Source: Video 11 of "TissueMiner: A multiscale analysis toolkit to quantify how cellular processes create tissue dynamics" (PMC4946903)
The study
The authors built software that stores and analyses segmented, tracked epithelial cells from long time-lapse movies, and use it to compare cell behaviour in vein and inter-vein regions of the developing Drosophila pupal wing.

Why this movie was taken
It illustrates mapping of cell rearrangements (T1 transitions, neighbour exchanges) onto the tissue. The wing is wild type, carries knock-in Ecad::GFP (grey, outlining cell contacts) and was imaged live at 25°C. One panel; the red clock gives hours after puparium formation (hAPF), 15.0 to 31.9, about 5 min per frame. By the paper's description, each contact lost or gained gets an orientation; these are summed in square boxes (33 µm in the matching figure), averaged over about 50 min, and drawn as bars: angle is the net rearrangement axis, length its magnitude. Lost contacts count along the line joining the two cell centres, gained contacts perpendicular to it. No bars show in the first or last frame, and their colour is not stated. No scale bar is visible in those frames.

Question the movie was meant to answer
How are cell rearrangements oriented across the wing, and does this pattern vary with place and time?

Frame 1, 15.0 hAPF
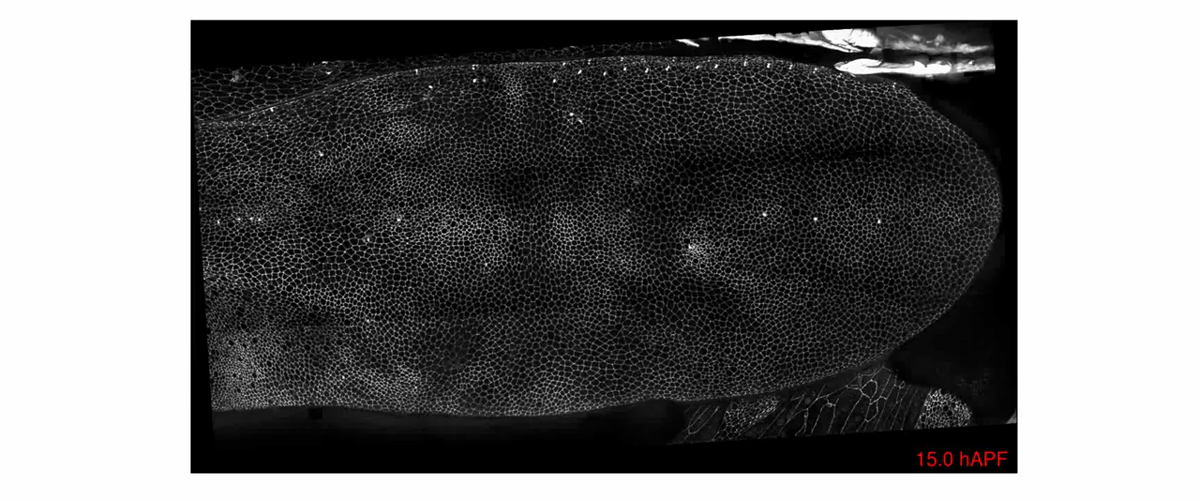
The pupal wing is a sheet of epithelial cells held together by E-cadherin adherens junctions, and Ecad::GFP at these junctions outlines each cell. The cells can reshape the sheet by changing shape, dividing, leaving it, or exchanging neighbours. In a T1 transition, one contact shrinks to a point and a new one grows between cells that were previously apart. Randomly oriented T1s only shuffle cells, whereas aligned T1s narrow the tissue along one axis and lengthen it along the other. Earlier work showed that the hinge contracts during these hours while extracellular matrix, including Dumpy, tethers the blade margin to the cuticle, so tension builds along the proximal-distal axis (PMC4574473). The movie asks how T1s are oriented as this happens.

At 15 hAPF the tissue is still broad and blunt-tipped, and prospective hinge makes up almost half of its visible length, with no line yet marking where the blade begins. Most cells are irregular polygons without strong common elongation, and packing varies, with smaller apices crowded in the most proximal-posterior region. Scattered large, rounded cells are probably preparing to divide. Bright puncta spaced along the anterior margin, and a few in a line within the blade, are probably sensory organ cells, the inner ones along vein L3. Veins are not yet clearly distinct. No bars are drawn, so rearrangement cannot be judged yet.

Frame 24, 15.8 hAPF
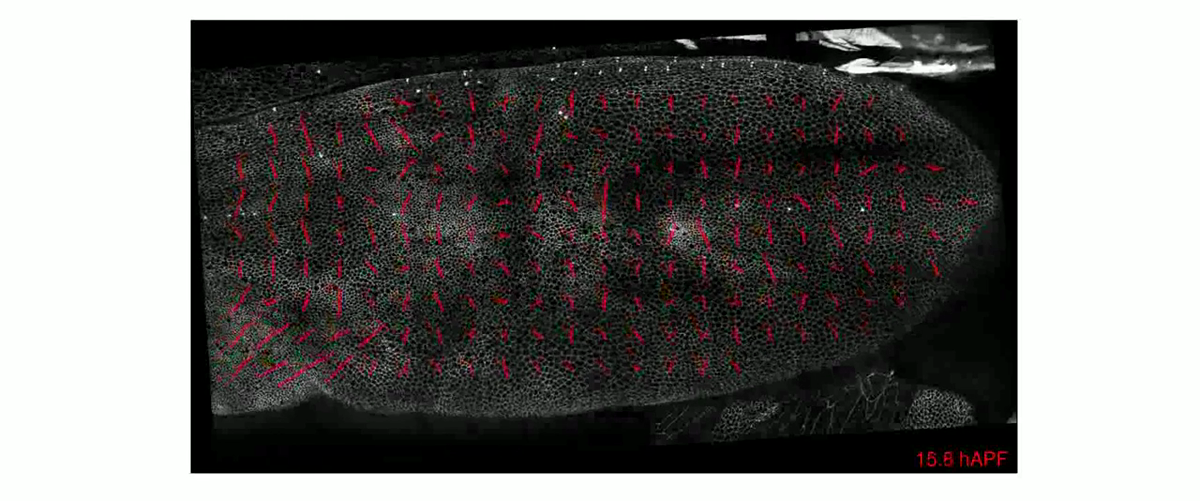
Cells across most of the wing are now exchanging neighbours with a net bias along the anterior-posterior axis. The bars follow the axis along which T1s extend tissue, so these exchanges widen the wing and shorten it proximal-distally, the opposite of eventual wing elongation. The bias is present in both the blade and the prospective hinge. It became aligned in the proximal and middle blade by about 16 hAPF, where bars stay short but mostly agree, while the longest anterior-posterior bars are in the most proximal, anterior part of the prospective hinge. Only the tip stays weak and mixed.

The proximal-posterior hinge cells differ: their bars lengthen strongly and tilt obliquely, while a notch deepens in the nearby margin. Hinge contraction and folding probably drive this local flow.

The L3 sensilla shift toward the hinge while the tip barely moves, and the two most distal ones spread apart. This fits tissue pulled proximally against a tethered margin. In earlier wing studies, early T1s likewise opposed elongation while cells stretched proximal-distally, suggesting active rather than purely stress-driven exchange (PMC4574473). The clock appears to read 15.8 because its first digits are smeared; it is 16.8 hAPF, so this took nearly two hours.

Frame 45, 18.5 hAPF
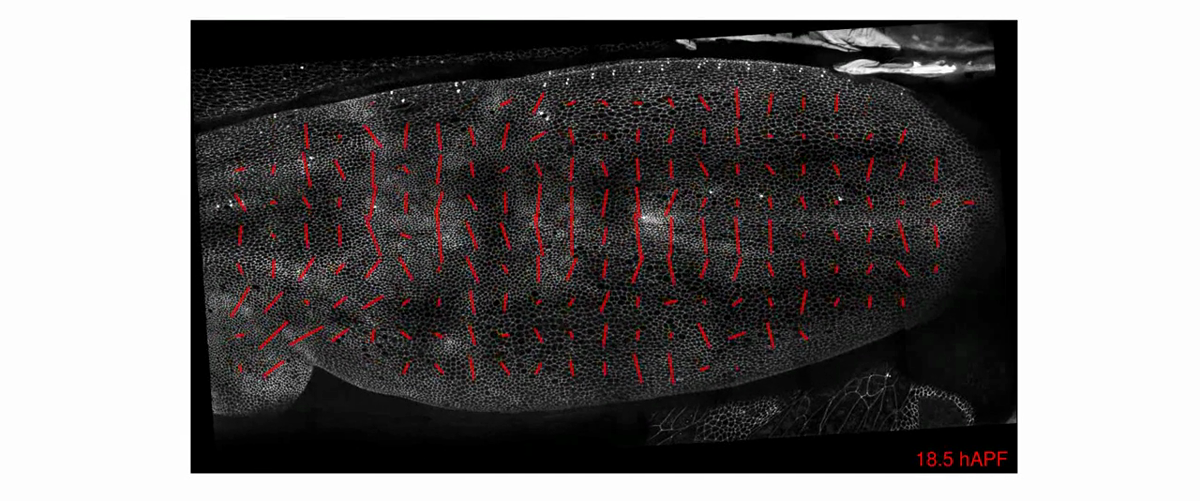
Cells from the middle of the prospective hinge to the middle of the blade now exchange neighbours along the anterior-posterior axis more strongly and coherently. The bars there lengthened gradually, nearly doubling in net strength in the proximal blade, and lined up across neighbouring boxes. Those in the most proximal hinge weakened after about 17.3 hAPF, so the strongest bias has moved distally, into a belt that straddles the future hinge-blade junction and the tissue around the proximal L3-L4 region. Bars near the tip and posterior margin remain weaker and more variable.

These T1s should widen the blade, yet it does not visibly broaden. Other processes must offset them, probably cells stretching proximal-distally, as reported in earlier wing studies (PMC4574473). The L3 sensilla kept moving toward the hinge while the tip retreated little, so the tissue is still being drawn proximally against distal anchorage. Exchanges across this pull again suggest active junction remodelling rather than simple stress relief.

The proximal-posterior notch sharpened beside a rounded lobe. The oblique exchanges there stay long and well aligned, so the local flow that shapes the notch continues. Faint longitudinal stripes may be emerging veins. This interval lasted about 1.7 hours.

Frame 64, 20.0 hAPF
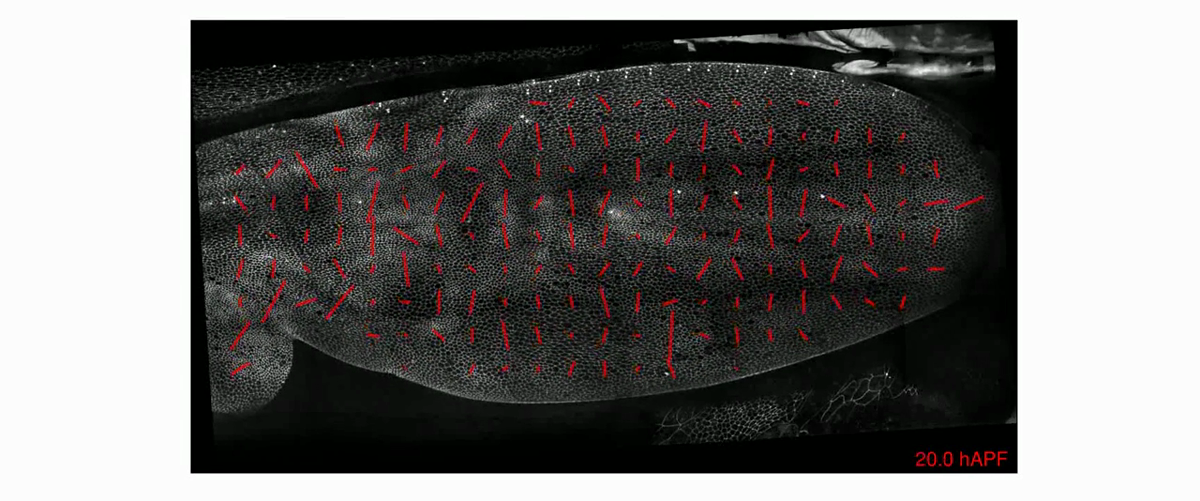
Cell rearrangement in the blade passes its strongest anterior-posterior bias and begins to lose it. Neighbour exchanges hold this direction until about 19.1-19.4 hAPF; by 20.0 the net bias has fallen by about a third in the proximal and middle blade, and neighbouring boxes agree less, so T1s now oppose wing elongation more weakly. In the tissue at the future hinge-blade junction the bars stay long and aligned. In the last half hour or so, a few boxes at the tip turn toward the proximal-distal axis. This may be an early local reversal, although edge boxes hold few cells and are noisy.

The tissue meanwhile stretches along its length. The distal L3 sensilla move toward the hinge, the innermost by about one box width and the outermost by about half that, so their spacing grows while the tip stays nearly fixed. The blade also narrows slightly. Since net T1s would still widen it, cell elongation and oriented division probably supply the stretch; both contribute proximal-distal shear at this stage in other wings (PMC4574473). Rising tension may be starting to override the early T1 bias.

The posterior notch is still drawn proximally, but oblique exchanges around it fluctuate without a clear trend.

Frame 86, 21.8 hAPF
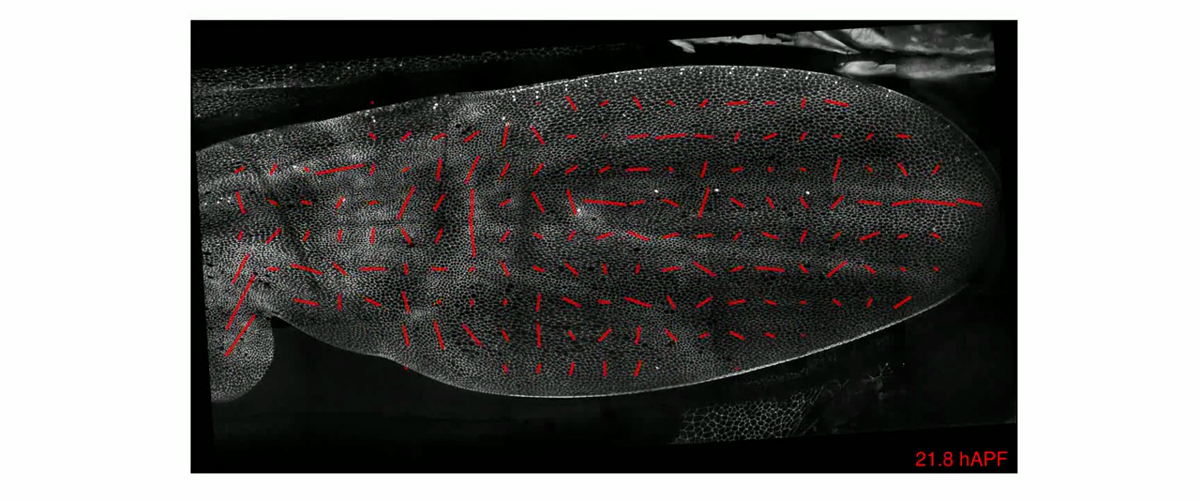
Cells in the distal blade have switched the direction of their neighbour exchanges, so T1s there now tend to lengthen the wing. The reversal hinted at near the tip is borne out: from about 21 hAPF, proximal-distal bars persist along distal L3 and appear in the anterior blade, then in more central boxes. The proximal blade lost its anterior-posterior bias by about 21.3 but has not yet gained the new one, its bars remaining mixed. The old bias stays strong only farther proximally, in a prominent transverse strip of long bars at the hinge-blade junction.

The L3 landmarks keep moving toward the hinge, inner ones farther than outer ones, while the tip hardly moves. The blade narrows slightly, so stretching continues but now with distal T1s helping. Probably, tension accumulated in elongated cells has begun to be relieved by exchanges along the pull; earlier wing studies found this shift from cell stretching to rearrangement, with net T1 shear crossing zero near 21.5 hAPF (PMC4574473).

Near the hinge, an oblique furrow sharpens and the posterior lobe is drawn proximally, consistent with continued contraction and folding. Oblique exchanges persist beside it. Longitudinal stripes, probably veins, are clearer.

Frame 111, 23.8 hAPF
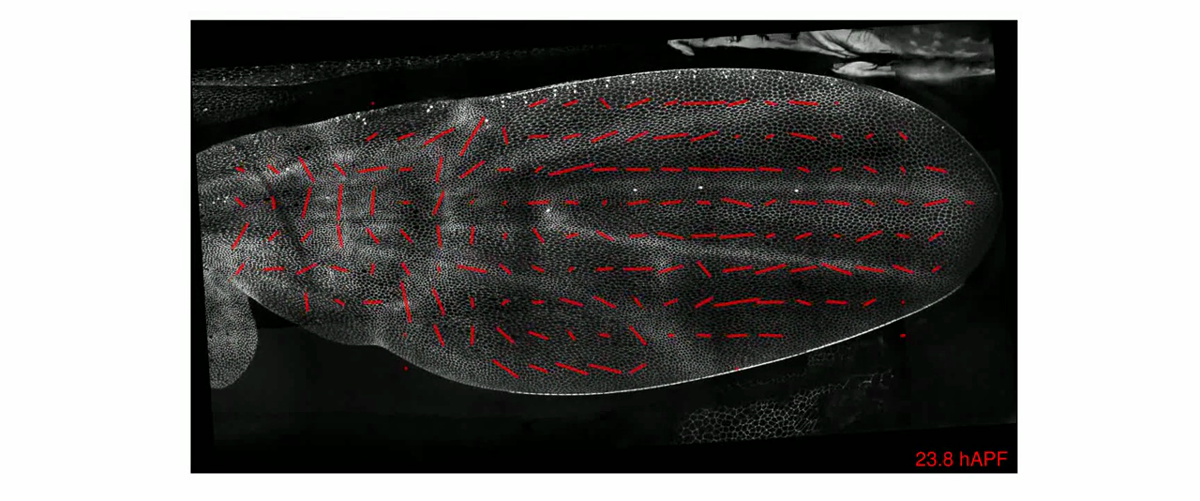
Most blade cells now exchange neighbours so as to lengthen the wing. Proximal-distal T1s grew first along anterior interveins and in distal-posterior boxes, and by the end line up across nearly the whole distal half. The proximal-posterior blade remains mixed and oblique.

Hinge-side cells still do the opposite. Their anterior-posterior bias strengthened just distal to the furrow from about 22.4 hAPF, then partly eased, so T1s there shorten tissue that the blade feeds proximally. This probably reflects compression by the contracting hinge, with the tethered blade under tension.

The L3 sensilla moved proximally by about a third (outermost) to two thirds (innermost) of a box against an almost fixed tip, and the blade narrowed slightly. Aligned T1s therefore now contribute to convergent extension, probably relieving stored stretch. The posterior lobe lost its bars as it receded, perhaps from lost tracking.

L4 and probably the posterior crossvein sharpen, likely because vein cells' apices are narrowing and packing junctional E-cadherin closer.

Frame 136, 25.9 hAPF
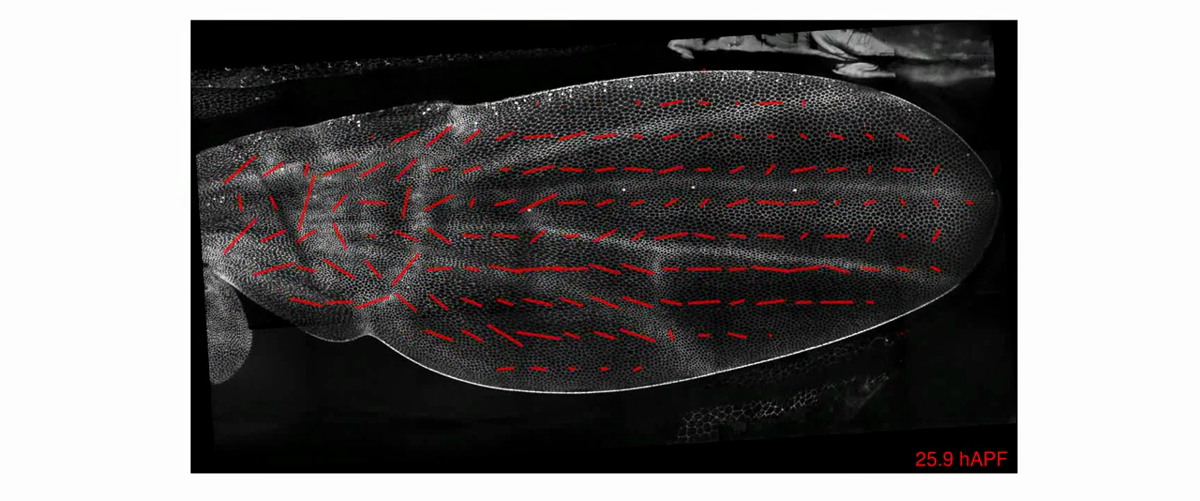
Neighbour exchanges that lengthen the wing have spread into the posterior and proximal blade while easing at the distal end. Proximal-posterior cells, mixed two hours ago, first aligned obliquely and then turned toward the proximal-distal axis, with long, coherent bars now around L4 and the posterior crossvein. Near the tip, bars shortened and some tilted across the wing late on, probably because less stretch remains to relieve there, though these boxes are noisy.

Hinge-side anterior-posterior exchange held until about 25 hAPF, then broke into oblique and longitudinal patches. A transverse band of dense Ecad::GFP sharpened at the hinge-blade junction as the posterior notch moved proximally, probably marking crowded or folding cells.

Proximal flow continues but fades distally: a sensillum-like spot just anterior to proximal L4 moved somewhat more than half a box, the inner L3 sensillum about a third, and the outermost barely. The blade is therefore still stretching, mainly proximally. L2, L5 and the posterior crossvein grew clearer as vein differentiation probably continued.

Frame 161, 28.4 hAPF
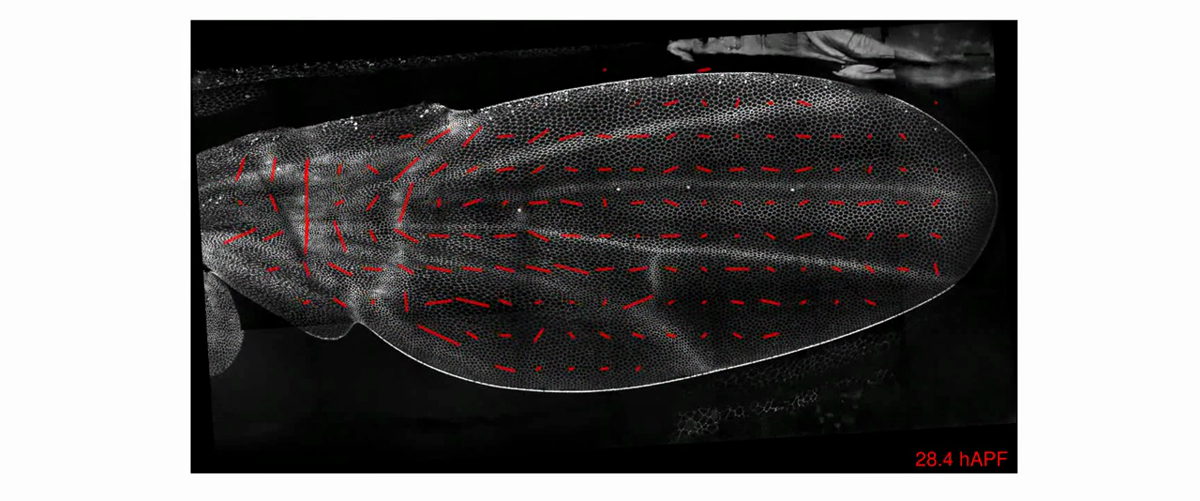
Net neighbour exchange in the blade begins to wind down but has not lost its direction. Proximal-distal T1s stayed strong until about 27 hAPF, with the longest bars along posterior L4; after that the bars shortened, and by 28.4 the net bias is about half its 26.6 value in the middle and distal blade and about two thirds in the proximal blade. Most bars still lie near the proximal-distal axis, so T1s keep adding some lengthening, more slowly. A short bar means little net bias, so T1s may be rarer or may increasingly cancel out.

Proximal flow slowed too: the spot beside proximal L4 moved about a third of a box and the inner L3 sensilla about a seventh, with blade width nearly unchanged. Probably hinge pull is fading and much of the distal cells' stored stretch is spent; earlier work found that packing becomes more hexagonal during these stages.

The hinge remains active. Long bars along the dense hinge-blade band peak around 27 hAPF and then shorten, but anterior-posterior exchange just distal to the furrow keeps strengthening and is near its greatest at 28.4. The band moved about two thirds of a box proximally, consistent with local shortening by continued hinge contraction. L3, L4 and the posterior crossvein look narrower and sharper.

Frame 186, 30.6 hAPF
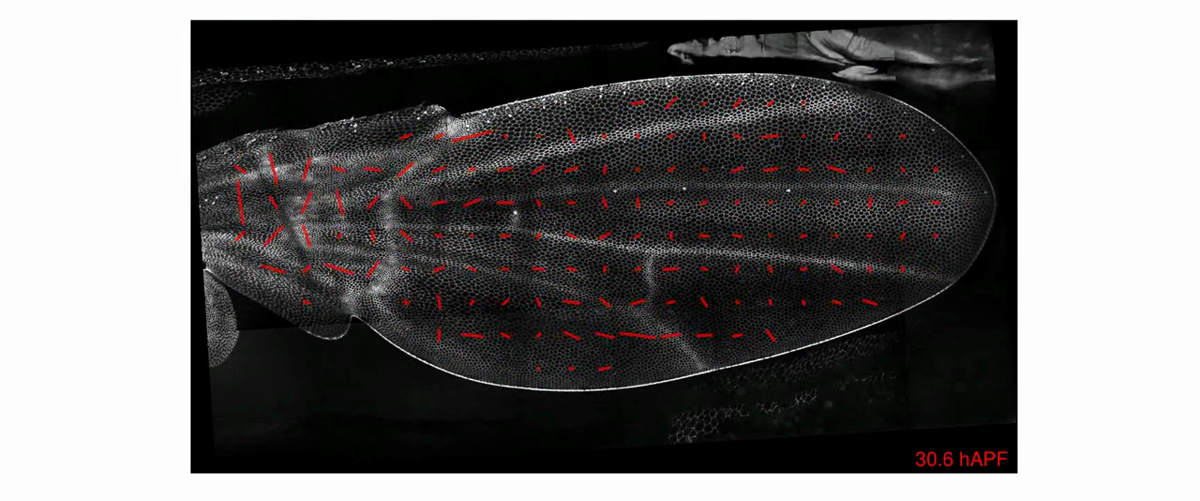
Neighbour exchange in the blade has fallen to a low level, so the phase in which T1s reshape the wing is nearly over here. The decline was gradual: the proximal-distal lean was still plain at about 29.3 hAPF, and by 30.6 only a weak lean is left in the proximal and middle blade and almost none near the tip. The proximal-posterior cells were last to quiet: their aligned and oblique bars persisted to about 29.8 hAPF, then shortened. A few longer proximal-distal bars near distal L5 appear only from about 30.2, too late to call a trend.

Proximal flow has nearly stopped. The L3 sensilla moved about a tenth of a box and blade width held steady, consistent with little remaining imbalance between hinge pull and margin tethering.

The hinge is slowing but not still. Its anterior-posterior bars waxed and waned before ending shorter, oblique exchange along the anterior hinge-blade band faded last, and that band still moved about a quarter of a box proximally.

A short transverse streak sharpens between the spot beside proximal L4 and the vein: probably the anterior crossvein, making the spot its sensillum. Vein differentiation thus seems to continue while net rearrangement fades.

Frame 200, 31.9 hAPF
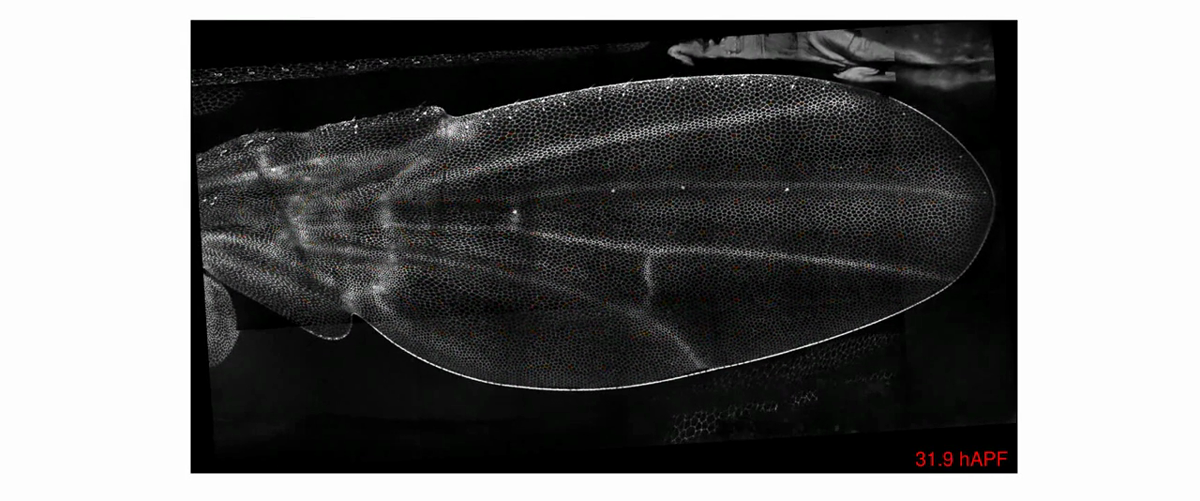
The blade ends probably close to mechanical rest, with little net neighbour exchange and almost no flow. Until about 31.4 hAPF its bars stay mostly short, mixed in the middle and distal blade and leaning weakly proximal-distal only in the proximal blade. The longer proximal-distal ones near distal L5 shrink by about 31.2, so they were a fluctuation. The L3 sensilla move less than a tenth of a box. The bars then vanish everywhere at once, most likely because the 50-min averaging window runs out of frames, not because T1s stop.

Hinge cells still rearrange. Anterior-posterior exchange there gives way to longer oblique bars beside the furrow, and a proximal-distal bar persists just distal to the hinge-blade band from about 31.0. The band itself barely shifts, so these are probably local adjustments around folds as contraction ends.

Overall, T1 orientation varied with place and time: early exchanges opposed elongation, then the bias reversed from the distal blade proximally, lengthened the wing and faded, while the hinge kept its own pattern. The veins stay sharply marked by Ecad::GFP, so their pattern holds as the tissue settles.

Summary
The pupal wing is an epithelial sheet whose cells, outlined by junctional Ecad::GFP, reshape it partly by exchanging neighbours. In other studies, hinge contraction pulls on a blade tethered to the cuticle (PMC4574473). The motion here fits that: from 15.0 to 31.9 hAPF, the L3 sensilla moved about three to four and a half box widths toward the hinge while the tip barely retreated. Their overall spacing grew by about half, and the blade narrowed by roughly a tenth.

From about 16 to 20 hAPF, net T1s opposed this lengthening, most strongly near 18.5–19.4, so other processes, probably cell elongation and oriented division, must have supplied it. The T1 bias weakened by 20.0, reversed distally from about 21, and spread across most of the blade by 23.8–25.9. Exchanges then aided lengthening, probably relieving stored stretch. Net exchange faded gradually after about 27 and was low by 30.6, as flow slowed. Hinge cells showed recurring anterior-posterior exchange near the furrow until late, interrupted by oblique or longitudinal spells, and the veins sharpened.

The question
T1 orientation varies with both place and time. At 18.5 hAPF, anterior-posterior bars dominate the distal hinge and the proximal and middle blade, while proximal-posterior hinge bars are oblique. At 23.8, proximal-distal bars span the distal half, but cells near the furrow and hinge-blade junction still exchange along the anterior-posterior axis. By 28.4, blade bars are shorter but still mostly proximal-distal, with long anterior-posterior ones beside the furrow; only by about 30.6 are they short and largely mixed.

The movie answers the descriptive question clearly for this one wing. The intermediate frames, around 20–22 hAPF, show the reversal. It cannot give T1 frequency, because opposing exchanges cancel, nor can it show causes. Edge boxes are noisy, and the first and last frames carry no bars.

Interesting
1. Distal cells reverse their exchanges first, yet they are not the most stretched. The companion cell-elongation map of this wing shows distal cells elongating later and less than proximal ones, peaking near 21.3 hAPF and relaxing first, whereas proximal-blade cells relax only from about 25. The amount of stretch alone therefore may not set where reversal starts; distal junctions could yield at lower stretch, or active exchange could end there sooner. The timing is visible, the explanation a guess. Local recoil after laser cuts, compared with T1 onset, would test it.

2. The hinge-blade junction gathers a dense transverse Ecad::GFP band, clear by 25.9. Its cells had kept the longest anterior-posterior exchanges at 20–22, after the proximal blade lost its own. It could be a mechanical boundary where contracting hinge cells crowd or fold. The band is certain, its nature is not. Cross-sections, myosin imaging and laser ablation on either side would help.

3. The posterior blade margin becomes a bright, continuous line by 21.8 and keeps brightening relative to the tissue beside it until about 26–28. Margin cells may be aligning or enriching E-cadherin, perhaps resisting stretch. Confidence is low, since an edge curving out of the projection would look similar. Three-dimensional imaging, a membrane marker and recoil after margin cuts would test this.

